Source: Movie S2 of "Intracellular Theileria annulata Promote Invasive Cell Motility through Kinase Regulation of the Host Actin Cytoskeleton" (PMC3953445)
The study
The authors work with cultured bovine macrophage lines infected with the intracellular parasite Theileria annulata. They ask whether the cytokine TNFα and the host serine/threonine kinase MAP4K4 (called NIK in mouse) have a role in the shape, actin cytoskeleton and movement of the host cells.

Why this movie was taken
It is one of a set showing cells given extra kinase. TaC12 cells (an infected macrophage line) were nucleofected with EGFP-NIKwt, the wild-type kinase fused to EGFP, and filmed live 30 h later. Green is the EGFP fusion protein; there is no other marker. Single fluorescence panel. Movie S1 shows EGFP-NIKwt cells in DIC; Movies S3 and S4 show cells with a kinase-dead version (D152N). The printed clock runs from 11 to 3610 s, about 1 h. The caption gives 1 min intervals, but the file has 181 frames, some repeated, so the true interval is unsure. Playback 900×. Scale bar 20 µm.

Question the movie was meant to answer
How do the shape, edges and position of a cell expressing the wild-type kinase behave over an hour, and where in the cell is the green signal?

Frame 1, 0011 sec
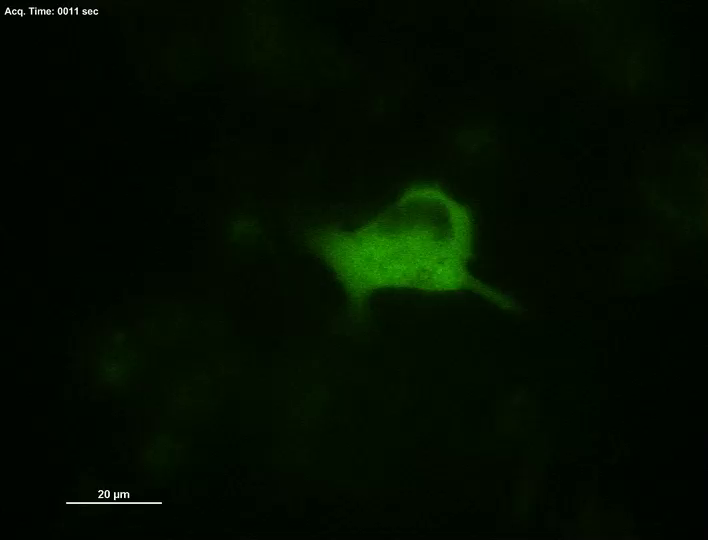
The cell is a bovine macrophage carrying Theileria annulata, a parasite that lives free in the host cytoplasm and, as known from other work, keeps its host proliferating and makes it motile and invasive. Such a cell changes shape through its cortical actin: polymerization pushes membrane outward, while myosin contraction and adhesion turnover pull it back. MAP4K4/NIK is a Ste20-family kinase that in other cells acts on adhesion turnover, membrane-linking ERM proteins and JNK signalling, so extra active kinase might alter how edges extend and retract. The movie follows one such cell for an hour; without a control here, its behaviour alone cannot be credited to the kinase.

At the start the cell is spread and irregular, with a body roughly 30 µm across. It extends a thin, straight process about 13 µm long, plus a blurred extension and a tapering corner, both reaching toward unlabelled neighbours that the paired DIC film of this field (Movie S1) shows touching it. The concave free margin suggests a cortex under tension between attachment points. EGFP-NIK fills the cytoplasm and enters the process, with no clear enrichment at the edge. It is largely excluded from an off-centre oval, the host nucleus: DIC shows two nucleoli there. The parasite is unlabelled, and neighbouring cells express little or no fusion protein. Whether these protrusions are growing or retracting cannot yet be told.

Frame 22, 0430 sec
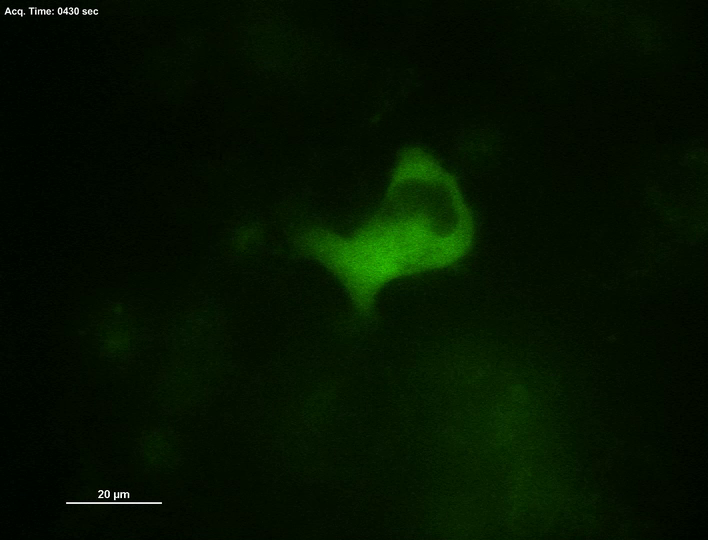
The cell is repolarizing: it pulls in its long, thin process while pushing out a lobe in front of the nucleus. The process thins first with its tip almost in place, begins shortening after about 130 s, retracts faster after 250 s and is gone by 430 s, leaving a rounded corner. This sequence suggests that the tip adhesion held against tension and then released, letting actomyosin contraction draw the process in; focus change alone would not explain the rounding. In the paired DIC film a tuft of fine fibres remains at that corner.

Over the same 7 min the lobe advances roughly 8 µm, about 1 µm/min. DIC shows its edge thrown into ruffles, which favours actin-driven protrusion, though pressure could contribute. The other two extensions persist and become better defined, so retraction is local rather than a general collapse. The nucleus barely moves until about 250 s, then shifts 3–4 µm toward the lobe, so body displacement has already begun.

EGFP-NIK fills the new lobe as cytoplasm enters, still without clear edge enrichment. Its kinase activity could favour adhesion release, but this movie cannot test that.

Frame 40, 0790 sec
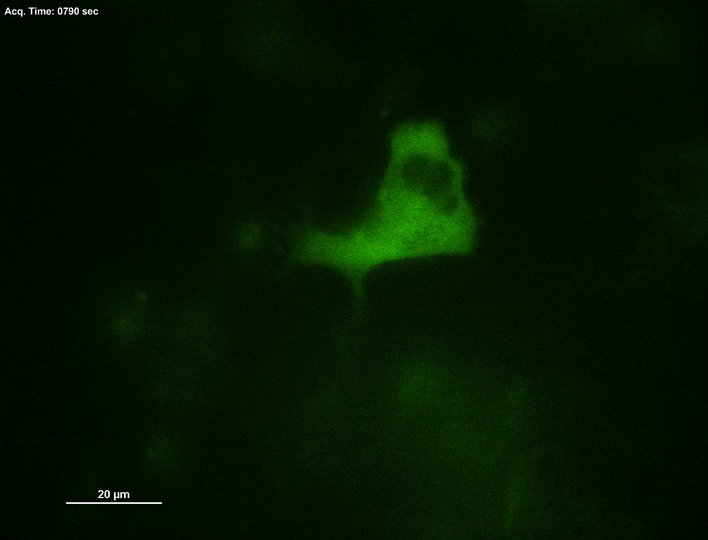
The cell is moving its contents further toward the new lobe, so body displacement continues behind the advancing front. The lobe advances another 5 µm or so at a fairly steady 0.9 µm/min and broadens into a blunt front, ruffled in the paired DIC film. The nucleus follows by about 5 µm, mostly after 610 s. That lag suggests actomyosin pulls or squeezes it forward; its smaller outline could reflect reorientation or a focus change.

Away from the lobe, the tapering extension drains from a broad cone to a thin thread by 790 s while its tip barely withdraws, repeating the thinning that preceded the first retraction. The tip probably remains attached as the body pulls away; in DIC the thread runs toward a neighbouring cell. The rounded corner sharpens and the margin beside it straightens, consistent with cortical tension between anchored points. The side process still holds, so rear release is incomplete.

EGFP-NIK stays cytoplasmic, filling the lobe without clear enrichment at its front.

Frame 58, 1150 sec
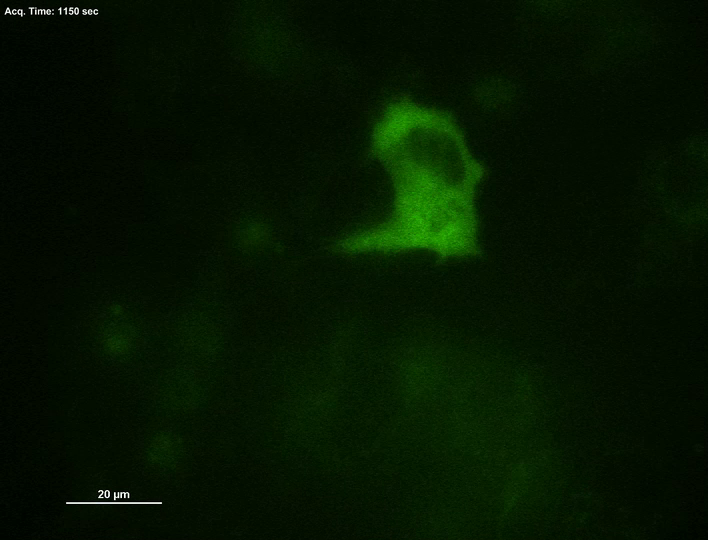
The cell is releasing its old attachments while its front broadens. The thin thread shortens after 850 s and is gone by about 1090 s, completing the drain-then-retract sequence seen in the first process. The side process narrows next: it frays into fine strands with its tip almost in place at 1090 s, then shortens by about 4 µm within the following minute. The strands are probably retraction fibres, held by a few last adhesions until contraction overcame them.

The front slows to roughly 0.5 µm/min and spreads sideways, then gains about 2 µm in that same final minute. Release of rear tension may have freed it, though the coincidence doesn't prove cause. The nucleus moves almost 6 µm forward, faster than the front for most of this interval, so it catches up with it, but the rear corner stays put and translocation remains incomplete. On the side facing its neighbours, the cell's concave margin follows the bulging edge of an unlabelled cell in the paired DIC film, so contact as well as tension shapes it. A small spike persists on the free flank from 1030 s.

EGFP-NIK still follows cytoplasm. Small dim patches in the rear cytoplasm could be vesicles or parasite; no marker distinguishes them.

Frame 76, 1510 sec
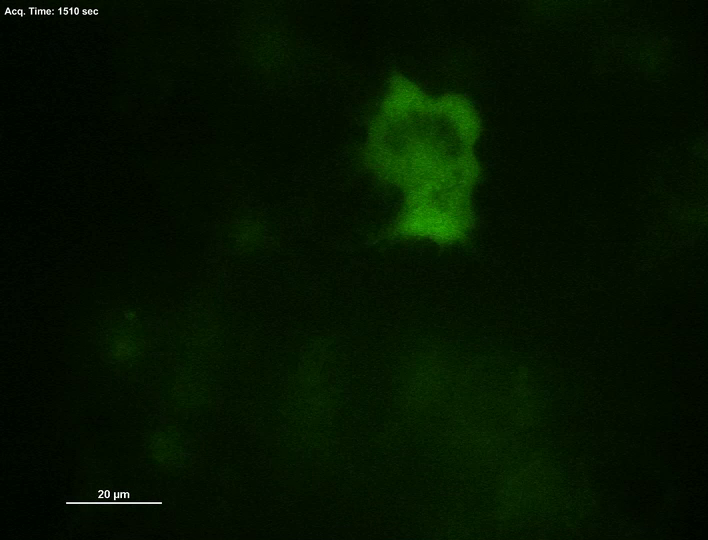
The cell is finally letting go at its rear, so translocation now involves the whole cell. The side process drains and thins, then is largely withdrawn, leaving a faint strand, probably a retraction fibre. The rear margin barely moves until 1450 s, then advances about 2.5 µm within the last minute, as though its remaining anchors yielded to contraction.

The front reorganizes before that: around 1390 s it pushes out a narrow point by about 3 µm, which cytoplasm then fills, while the neighbouring corner swells into a rounded lobe. The paired DIC film places the point along the edge of the neighbouring cell cluster, so it may be tracking that contact, and shows wrinkled, ruffled membrane on the lobe and flank. Actin-driven extension is therefore likelier than smooth, pressure-driven blebbing. Because this precedes rear release, loss of rear tension cannot be its trigger.

The nucleus moves a further 4 µm or so forward and turns across the cell. EGFP-NIK brightens toward the rear margin, more likely because contraction thickens the cytoplasm than through recruitment, though a volume marker would be needed to tell. A dim rear patch persists, favouring a real, unidentified inclusion.

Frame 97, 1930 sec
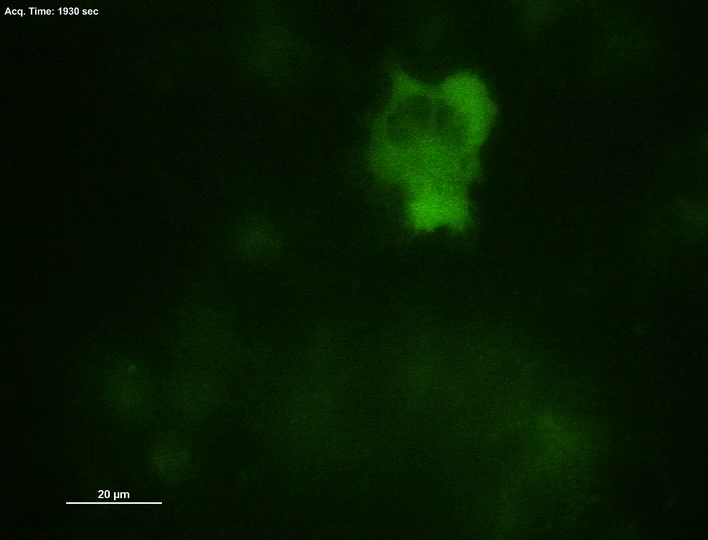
The cell is shifting its protrusive activity to the front corner that faces open substrate. The narrow point, which abuts neighbouring cells in the paired DIC film, drains from a broad triangle to a thin spike, its tip nearly fixed and probably still attached. The other corner first becomes angular, then after about 1690 s swells at roughly 1 µm/min into a broad lobe. EGFP-NIK makes the lobe look smooth, but DIC shows ruffles and fine spikes along its edge, so actin assembly probably drives it. Competition for actin machinery or membrane, or inhibition by cell contact at the other corner, could produce the switch.

The rear advances about 2.5 µm, with an early step, a near-stall and a small late gain. Its side strand disappears and the tail narrows, but its scalloped margin suggests that a few anchors still resist contraction.

The nucleus moves forward by about 3 µm, and by 1930 s a thin EGFP-NIK-containing strip crosses it. In DIC the strip falls between the two nucleoli, so a fold or cleft in one nucleus is the simplest reading; two touching nuclei are not excluded.

EGFP-NIK is brightest in the new lobe and tail, probably where cytoplasm is thickest; neither shows a distinct edge band.

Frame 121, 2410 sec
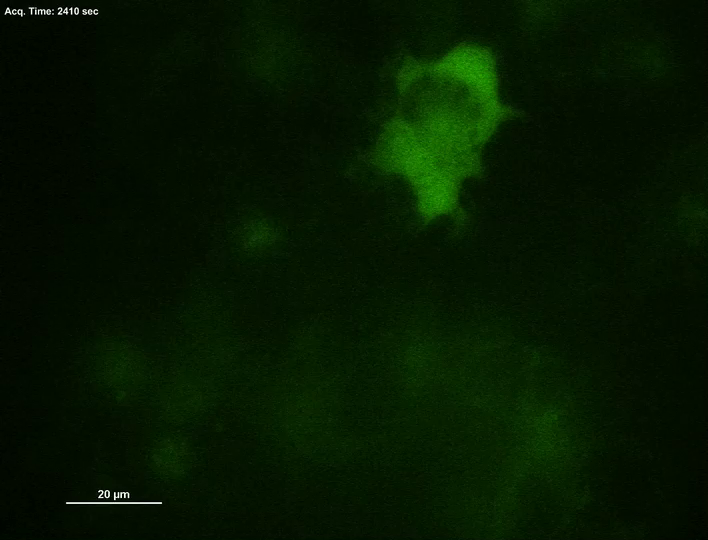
The cell is committing to the newer front corner and towing its body after it, with the rear still partly anchored. The lobe turns angular by 2050 s and squared by 2170 s, advances slowly until 2230 s, then gains over 2 µm in one minute before slowing. Angular corners, and the ruffled sheet seen there in the paired DIC film, point to local actin assembly and adhesion rather than pressure alone. A spike about 5 µm long appears on the front flank after 2290 s. It is new protrusion, because its tip reaches ground beyond any earlier position of that margin.

The nucleus follows by about 5 µm. Its dividing strip blurs and reappears, so focus or folding probably contributes.

The tail narrows from about 13 to 8 µm, one corner draining to a faint strand, but its tip gains only 2–3 µm. The opposite flank holds, leaving a concave margin. In DIC an unlabelled cell's rounded edge fits into that concavity, so contact probably shapes it as much as tension. EGFP-NIK becomes less concentrated in the tail, consistent with cytoplasm leaving it, and remains without a clear edge band.

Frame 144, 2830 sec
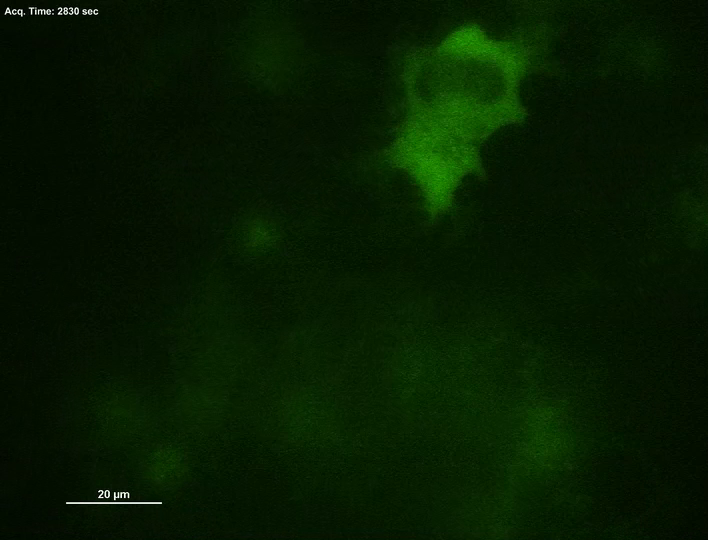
The cell keeps moving its front and central cytoplasm onward while its rear hangs on, so it stretches from about 38 to 41 µm. The front gains some 2.5 µm by 2770 s, then over 1 µm in the last minute as a rounded cap ahead of the nucleus, which shifts about 5 µm. The tail drains from a blunt stub to a point, yet its tip gains only about 1 µm, so it probably remains anchored.

The flank spike looks like an adhesion site: its tip holds within about 1 µm while the margin fills out to meet it, as a thin flat sheet in the paired DIC film. From about 2590 s a blurred EGFP-NIK-containing extension also grows from the front corner beside the spike toward a second neighbouring cell, overlapping its edge in DIC by 2830 s. It probably slips over or under that cell, which would explain its blur.

The concave free edge behind the spike deepens, consistent with tension between anchors. The opposite flank, against other neighbours, yields 2–3 µm gradually from about 2590 s.

The dividing strip recurs between the nucleoli, favouring a cleft or lobed nucleus. EGFP-NIK fills the cap without a distinct edge band.

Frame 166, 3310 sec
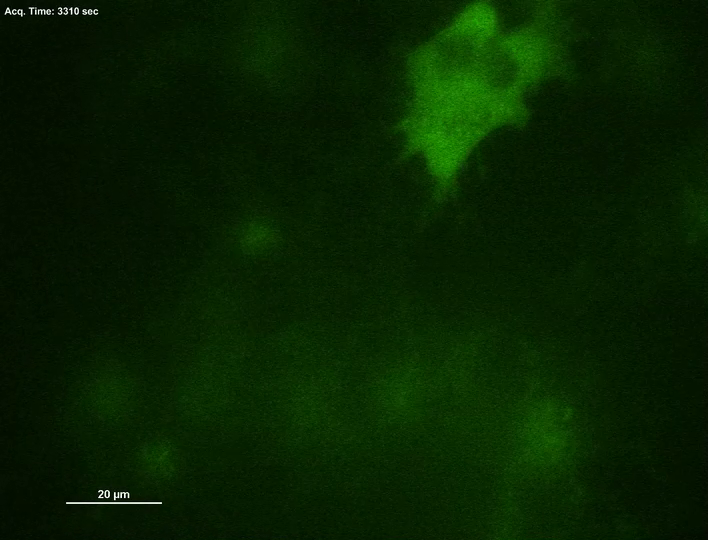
The cell renews its advance and splits its front, while several rear anchors give way. The front nearly stalls until 3070 s, gains about 2 µm in the next minute, pauses, then gains about 2 µm more after 3190 s. It has almost left the field, so this is a minimum. Cytoplasm fills the blurred extension into a second lobe beside the cap by 3310 s, leaving a notch between them. In the paired DIC film this lobe overlaps a neighbouring cell, so the cell is probably pushing over or beneath it as well as forward.

Behind, the small rear spike drains to a faint strand by 3190 s, leaving a smooth arc between the flank spike and tail. The tail thins and its EGFP-NIK-filled end withdraws about 5 µm, roughly half of it after 3190 s, and the opposite corner frays into short points as it recedes. The flank spike barely moves, strengthening its reading as an adhesion site.

The nucleus advances about 5 µm and tilts, appearing as two dark areas. DIC still shows two nucleoli travelling together, with the dark area nearer the second lobe bounded by a smooth arc beside the smaller one, so two parts of one nucleus are likeliest. EGFP-NIK enters both lobes without an edge band.

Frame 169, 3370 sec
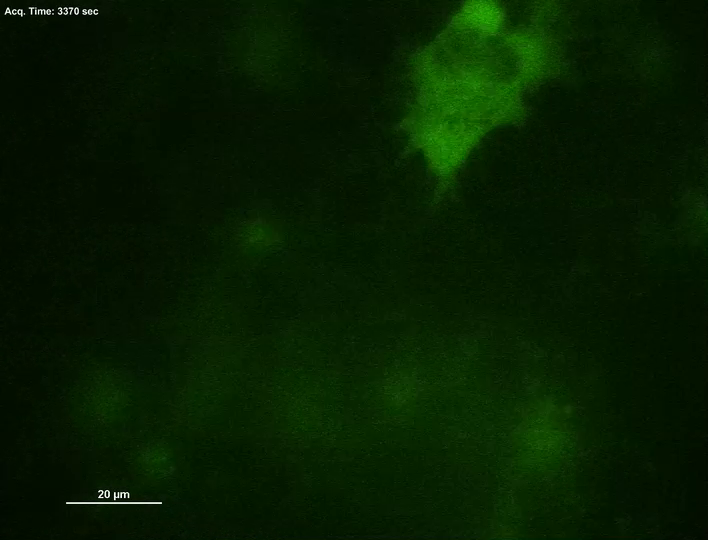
The cell keeps passing cytoplasm forward while its rear stays tethered, and its body now moves quickly: the nucleus advances about 1.3 µm in this minute, roughly twice its mean pace so far. The cap broadens at the edge of the field, so its own advance cannot be measured. At the back, the tail's EGFP-NIK-filled part shortens by about 1 µm and its end narrows to a faint stalk, but the tip hardly moves. This is the same drain-before-release pattern as before, and it suggests contraction pulling against a surviving adhesion; the paired DIC film shows a fan of fine fibres there. The frayed corner's points dim while staying in place, the strand beside the tail fades, and the flank spike still holds.

The nucleus now looks like one broad, unevenly dark oval behind the cap. Its two nucleoli persist in DIC, so the merging of the two dark areas probably reflects tilt, focus or cytoplasm above or below a lobed nucleus. EGFP-NIK remains cytoplasmic, bright in the cap and tail base, probably because the cell is thick there, with no distinct edge band.

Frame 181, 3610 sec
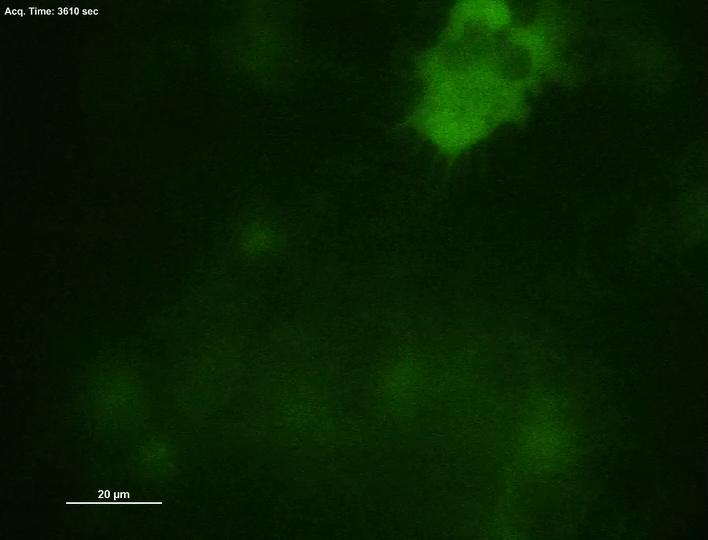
The cell completes its tail release and the rear compacts toward the body. The stalk thins and fades by about 3550 s, while the EGFP-NIK-filled tail shortens by roughly 5 µm, at 1–2 µm/min, and becomes a blunt triangle; it then almost stops in the last minute. By 3610 s fine strands hang from the rear margin, probably retraction fibres marking former adhesions. The frayed corner is reduced to one sharp spike and the flank spike persists as a blunt corner, so release remains site by site. The cap broadens, but its advance is cut off by the field edge; the second lobe remains over or under the neighbouring cell.

The nucleus advances another 3 µm and separates again into two dark areas. The rounded, sharply bounded one lies beside the smaller nucleolus, inside the smooth arc that outlines the nucleus in the paired DIC film, so it is probably part of the nucleus rather than a vacuole.

Over the hour the cell crawls by repeated protrusion and delayed release. EGFP-NIK stays cytoplasmic and is about equally bright in the cap and the compacted rear, probably through thickness. Without a matched control, neither the motility nor its pattern can be attributed to the extra kinase.

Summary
This *Theileria*-infected macrophage crawls by pushing out cytoplasm-filled lobes, moving its body into them and then releasing old attachments one at a time. At 11 s it is spread and held out by three extensions. By 430 s it has lost one process, pushed a lobe out ahead of the nucleus and begun to shift the nucleus. It releases the remaining two by about 1510 s. Around 1690–1930 s protrusion shifts to the front corner facing open substrate, which then leads. The tail drains and holds, stretching the cell to about 41 µm by 2830 s, and is drawn in mostly after 3190 s. From about 2590 s a second, blurred extension grows over or under a neighbouring cell. By 3610 s the rear is compact and trails fine strands, while the front has left the field.

The nucleus moves roughly 40 µm, about 0.7 µm/min, whereas a dim neighbour shifts only about 3–4 µm, so stage drift cannot explain the travel. The paired DIC film of the same cell (Movie S1) shows ruffled front edges, which favours actin-driven protrusion, with actomyosin contraction probably working against adhesions; none of these is labelled. It also shows unlabelled cells along one flank, so contact helps shape that margin.

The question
The movie answers this clearly for displacement and general shape, and partly for fine edges and localization. The cell expressing wild-type kinase stays polarized and mobile, repeatedly remodelling its edges (11, 1150, 1930 and 3310 s). Its front extends lobes and points, while its rear thins, frays and retracts stepwise (3310–3610 s). EGFP-NIKwt is cytoplasmic throughout and largely excluded from the nucleus. It looks brightest in the lobe and tail at 1930 s and in both cap and rear at 3610 s, probably through thickness. No distinct edge band appears, though widefield-like blur could hide a thin pool; in carcinoma cells EGFP-MAP4K4 was found at the rear and on retraction fibres (PMC10300198). In Movie S4 the kinase-dead cell's nucleus shifts only about 5 µm, and nuclei of five neighbours in Movie S1 move about 1–9 µm. One cell per construct, with different contacts, still cannot show what the kinase changes.

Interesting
1. The nucleus stays close to the leading lobe, with most cytoplasm behind it (1150–1930 s), as in amoeboid leukocytes. In infected macrophages invading a matrix, the parasite lies between nucleus and trailing edge (PMC3782453), so the schizont may sit in the cytoplasm behind. I am confident of the nuclear position, unsure of the parasite's. A parasite surface marker and centrosome label in many cells would test it.

2. The nucleus sometimes appears as two dark areas (1930, 3310, 3610 s). DIC shows two nucleoli travelling together, and neighbouring cells also have two in one nucleus, so a cleft or lobed nucleus is likeliest. Two touching nuclei remain possible, and a schizont beside the nucleus could contribute. DNA dye, a parasite marker and z-stacks would separate these.

3. Extensions drain before their tips let go, so adhesion release may limit rear retraction. I am fairly confident of the sequence, less of the cause. MAP4K4 promotes focal adhesion disassembly in other cells (PMC10300198), which makes this step a good place to look. Labelled paxillin and myosin, traction measurements and matched D152N or EGFP-only cells would test it and any kinase role.

